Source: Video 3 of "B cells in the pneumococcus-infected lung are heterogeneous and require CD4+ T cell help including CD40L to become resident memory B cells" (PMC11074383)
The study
The authors give mice two self-limiting Streptococcus pneumoniae serotype 19F (Sp19F) infections one week apart, then study which B cells are in the lung, where they sit and which signals they need to become resident memory B cells.

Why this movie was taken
It belongs to the live-imaging part on memory B cells in the lung periphery. A lung from an Sp19F-experienced CD19-Cre PZTD reporter mouse was taken 24 hours after challenge with serotype 3 pneumococcus (Sp3), and its surface was imaged ex vivo by confocal microscopy in a transparent "crystal ribcage" with controlled ventilation and circulation. TdTomato (magenta) marks CD19+PD-L2+ cells. Cascade Blue dextran was given to mark the blood vessels (blue), but blue is not obvious in the frames checked. Single panel; time lapse over 30 minutes, shown at 100x speed; no printed clock. Scale bar 30 µm. Videos 1-2 show experienced lungs without the challenge.

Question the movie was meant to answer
Where are the TdTomato+ cells 24 hours after Sp3 challenge, and do they change position or shape during the recording?

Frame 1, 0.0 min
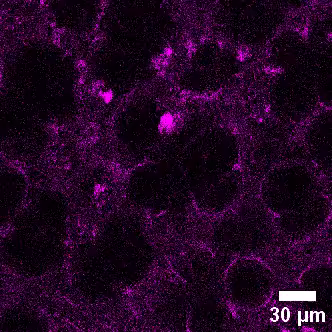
The lung periphery is built from air-filled alveoli separated by thin septa that carry capillaries, fibroblasts and resident immune cells. In this mouse, earlier Sp19F infections are expected to have left memory B cells in that tissue, where they could respond locally to returning pneumococci by becoming antibody-secreting cells. The reporter requires both B-lineage CD19-Cre and PD-L2 expression, so strong TdTomato marks probable memory B cells. Sp3 arrived 24 hours ago, and because its capsule differs from that of 19F, any antigen-specific recall would probably depend on shared pneumococcal antigens. The recording asks whether these cells patrol, change shape or stay put.

The alveoli here are open, appearing as dark, rounded spaces roughly 40 µm or more across, so the imaged tissue is still aerated. Two TdTomato-bright bodies stand out, about 10–15 µm across and compact, one in the septal tissue and one beside the airspaces near the centre; both are plausibly single B cells. Dimmer, ragged patches along the walls could be weakly expressing or out-of-focus cells, or autofluorescent macrophages, and the diffuse septal haze is probably background. Without a visible vessel label, I cannot tell whether the bright cells lie in capillaries, interstitium or airspace, and one frame says nothing about motility.

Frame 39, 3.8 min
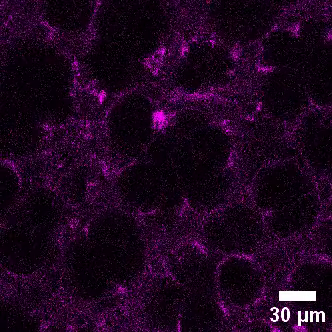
The brightest TdTomato+ cell is holding its place in the alveolar wall rather than patrolling. It shifts about 6 µm over nearly 4 minutes, but the surrounding alveoli shift almost equally, so this is the lung drifting, and the cell stays at the edge of the same airspace. B cells crawling through lymph node follicles typically cover about 6 µm per minute, and a displacement of that size would show here. The cell also stays compact, with no clear leading edge or trailing tail, as expected of a cell retained by adhesion or lacking a strong guidance cue; the frames cannot separate these.

The smaller bright body stays with its neighbouring septal patches but becomes smaller and dimmer, and a faint patch lower in the septum nearly disappears. Because airspace outlines also change slightly, a small focal shift probably explains both, perhaps with some bleaching, though the faint cell leaving the plane remains possible.

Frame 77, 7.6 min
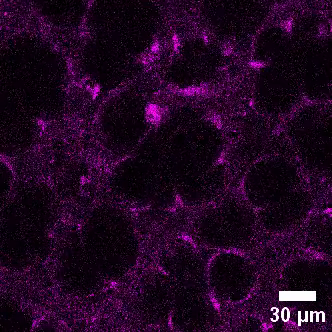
The TdTomato+ cell remains lodged in the alveolar wall, still with no sign of crawling. It shifts about 7 µm, but the nearest septal patches and airspace edges shift in the same direction by nearly the same amount, leaving at most 1–2 µm of movement of its own over almost 4 minutes. Its anatomical position is now clearer: a thin septum runs from its lower edge between two airspaces, so the cell probably sits at a septal junction rather than floating free in an alveolus. Whether it is in interstitium or capillary remains unresolved.

The cell, the smaller bright body and a faint septal patch all keep dimming until about 7 minutes, then recover together at about 7.4 minutes, the two fainter ones within a single frame. Separate cells would not change reporter content in concert that fast, so the optical section has probably been brought back toward their depth; bleaching cannot explain the recovery. The cell's dimmer shoulder, facing away from the smaller alveolus, never extends with the body following, so this is not directed protrusion. Immobility fits local retention, but does not show whether the cell is responding to Sp3.

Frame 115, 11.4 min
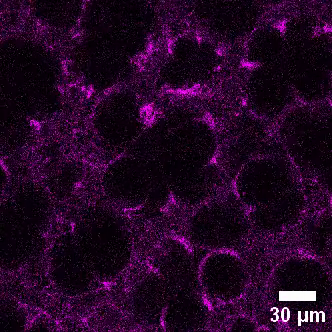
The TdTomato+ cell remains anchored at its septal junction; more than 11 minutes in, there is still no migration. The cell and the surrounding septa drift together by about 4–6 µm in the same direction, leaving no resolvable movement of its own within its niche.

What changes gradually is its fluorescence: the bright core fades from about 9.5 minutes until the body is evenly mottled, with its strongest signal along one margin rather than in the middle. With no protrusion extending, and nearby septal bands sharpening as the cell fades, the optical section has probably moved to another depth through the cell; slight internal rearrangement remains possible. Fragmentation or death is not evident.

The thin arcs lining the alveoli keep their curvature and travel with the walls. They are probably autofluorescent matrix, such as elastin, or wall tissue rather than B cells.

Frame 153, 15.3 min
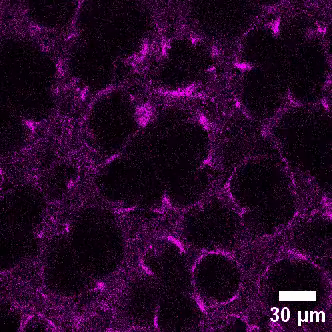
The TdTomato+ cell still holds its septal junction at 15 minutes, making retention the consistent behaviour so far. It shifts about 4 µm while the surrounding alveoli drift about 5 µm the same way, so there is no convincing crawling. The body goes on fading slightly and stays mottled, its middle now no brighter than its margin, and it extends no protrusion. A continuing, gradual change in an otherwise unbroken body favours a changing optical section and gives no support to fragmentation; subtle internal rearrangement is still possible.

Alveolar walls change in the opposite sense: two arcs facing each other across a lower alveolus sharpen together and outline its rim, while another rim appears near the lower edge of the field. Neither arc travels along the wall, which supports autofluorescent wall matrix, probably elastin, rather than elongating B cells. A bright patch on the opposite wall of the large airspace beside the cell has come up with these walls, whereas the smaller body seen from the start stays faint in its septum. Nothing here shows whether Sp3 has activated the cell: a stationary B cell could be resting or receiving local signals.

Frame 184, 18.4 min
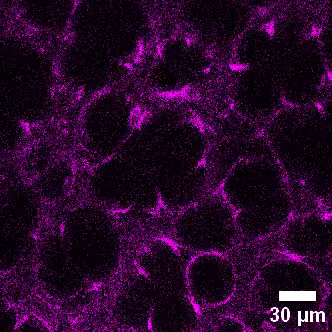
The TdTomato+ cell is still retained at its septal junction at 18 minutes. It moves about 4–5 µm, and nearby septal bands and alveolar rims drift about 4 µm the same way, so less than about 1–2 µm could be its own movement. Its fading has stopped, and it stays mottled without a protrusion, as an intact cell cut at a slightly different depth would look.

The bright patch on the opposite wall of the large airspace looks different from frame to frame, but it has no lasting change of shape: it stays about 13–14 µm long, lies along the septum and never leaves its place. It does keep brightening, in step with the septal band above the cell and the alveolar rims. A B cell could lie flattened in the narrow wall in this way, but a body that comes up together with the walls is at least as likely to be part of the wall, such as elastin. Neither body shows sustained crawling.

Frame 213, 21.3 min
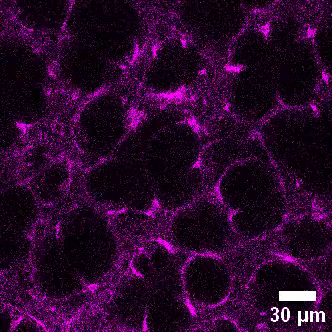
The TdTomato+ cell remains retained at its septal junction at 21 minutes: it moves just under 4 µm, and the surrounding alveolar walls drift by the same amount in the same direction, so no crawling is detectable. Its brightness is steady and its pattern patchy, without a protrusion.

The patch on the opposite wall keeps its length and place, so it gives no sign of a cell flexing or creeping along the septum.

The lung tissue shows more change than the cells. Alveolar rims, septal bands and septal tips go on brightening, while a hooked stretch of wall around a small airspace pocket in a lower alveolus keeps its shape. Such widespread brightening without any structure being rebuilt suggests a slow change of depth, which brings wall matrix into the optical section, rather than B cells wrapping around the wall.

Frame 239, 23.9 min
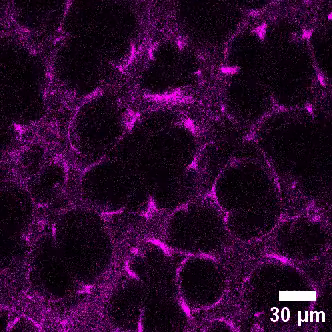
The bright septal-junction body still stays put at nearly 24 minutes: it moves about 3 µm, and the surrounding alveolar walls drift by a similar amount in the same direction. It becomes somewhat narrower and begins to lie along the line of the septum, without any protrusion, so nothing suggests it has begun to crawl. The patch on the opposite wall also holds its length and place.

The other bright body present from the start, in the septum across the small alveolus, fades further between about 22 and 23 minutes and now hardly stands out from the wall. It leaves no trail and does not reappear nearby, so dropping out of the optical section is the simplest reading, though movement in depth cannot be excluded. Meanwhile the rim of the alveolus beside the junction is more continuous, again fitting a change of depth rather than cells remodelling the wall.

Several septal structures are now as bright as the body I have been calling the TdTomato+ cell, so its B-cell identity is more provisional than my earlier notes implied. Retention remains the simplest reading if it is one, but its activation state is unknown.

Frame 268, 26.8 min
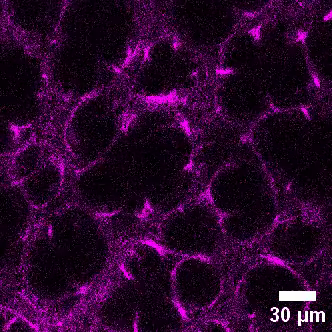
The bright bodies in the septa remain fixed to the lung's framework at nearly 27 minutes. The septal-junction body moves about 3–4 µm and the alveolar walls drift by the same amount in the same direction, leaving no convincing crawling. Its brightness holds, but it narrows further into a slanted streak lined up with the thin septum below it, while the walls around two small alveoli on the left become clearer. A cell elongating in place would also look like a streak, but the change is slow, involves no advance, and accompanies sharpening walls, so a slightly different depth through the tissue fits better. The patch on the opposite wall does not change in length.

Several of the brightest structures, including a short bar and a pointed body, sit where septa jut into airspaces. In developing mouse lungs, elastin fibres ring the alveolar openings and appear in section as patches at septal tips [PMC5974327], so these could be autofluorescent fibres rather than TdTomato+ B cells. The streak at the junction may itself be partly septal matrix, and some of the apparent immobility may therefore belong to matrix.

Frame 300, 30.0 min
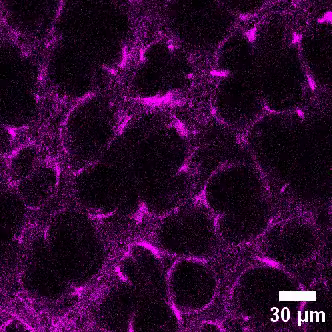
The bright septal bodies finish the recording still fixed to the alveolar framework, with no crawling resolved over 30 minutes. In this last interval the septal-junction body shifts about 3 µm and the surrounding walls and septal tips drift about 3–4 µm the same way. It ends as a slanted streak, about 18 by 8 µm, running into the thin septum below it, which stays visible. Because the body narrowed without advancing, while the walls around it came up in brightness, a changing depth through the tissue explains this better than a cell elongating. The patch on the opposite wall also keeps its place.

Any TdTomato+ B cells among these bodies are therefore lodged in or against alveolar walls and sessile on this timescale, which would suit memory cells held locally and ready to make antibody where pneumococci return. Immobility cannot separate them from autofluorescent elastin, though, and it does not reveal whether Sp3 has activated them. Slower movement, over hours, remains possible.

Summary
Earlier infection can leave memory B cells in lung tissue, where they become antibody-secreting cells when the pathogen returns, as shown for influenza [PMC9044924]. In this lung, 24 hours after Sp3, the alveoli stayed open and drifted together by about 38 µm in 30 minutes, unevenly: roughly 32–44 µm in different places. Two compact TdTomato-bright bodies were the best B-cell candidates at 0 min. Both dimmed until about 7 min and recovered abruptly at 7.4 min, together with a faint septal patch. The one at the septal junction then lost its bright core, was mottled from about 10 min, and narrowed to a slanted streak after about 22 min. The other, across the small alveolus, hardly stood out after about 23 min. Meanwhile septal bands, rims and tips brightened steadily, including the patch on the opposite wall, which was barely visible at the start and is a weaker B-cell candidate. The optical section most simply moved in depth, from the cells toward the wall matrix. No body was seen crawling.

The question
The movie answers this partly. At 0 min the likely TdTomato+ cells lie in or against alveolar walls, but without a visible vessel label, interstitium cannot be separated from capillary. The junction body moved about 35 µm, and the tissue at that spot is estimated to have moved 34–38 µm. At most about 4 µm in 30 minutes could be its own, and uneven tissue stretch or depth change could account for that, so it is sessile on this timescale. Its outline changes, but real shape change cannot be separated from focus. In one recording of an experienced lung without challenge, a compact body travels about 15 µm past its alveolar neighbours, stretching out and rounding up on the way, and another shifts about 9 µm. Nothing comparable happens here. That contrast suggests less movement after Sp3, but with so few cells and recordings it cannot establish an effect.

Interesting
1. The best candidate stays put 24 hours after challenge, whereas lung memory B cells doubled their mean speed within 24 hours of influenza rechallenge [PMC9044924]. The pneumococcus-experienced cell may have been held by adhesion or local signals, may be far from bacteria, or may already be becoming a plasma cell; alveolar plasma cells were sessile in the influenza study. Confidence is low, since it rests on one or two uncertain cells. Tracking many cells in three dimensions at several times after Sp3, with labelled bacteria and a plasma-cell reporter, would test it.

2. The two brightest initial bodies fade while walls and septal tips brighten, and in the other challenged recording many bright bodies likewise fade as walls sharpen. The B cells may occupy a different depth from the sharpest walls, perhaps just beneath the pleura. Confidence is moderate for a change of depth, because the recovery at 7.4 min was abrupt and shared, and low for the subpleural position. Drift-corrected z-stacks with a pleural marker would test this.

3. Bright bars and points sit at septal tips and stay fixed to the walls. They are probably elastin, which rings alveolar openings and looks like patches at septal tips in section [PMC5974327]. B cells could also lodge there. Confidence is moderate. Cre-negative lungs, spectral imaging, and elastin and B220 staining would separate fibres from cells.

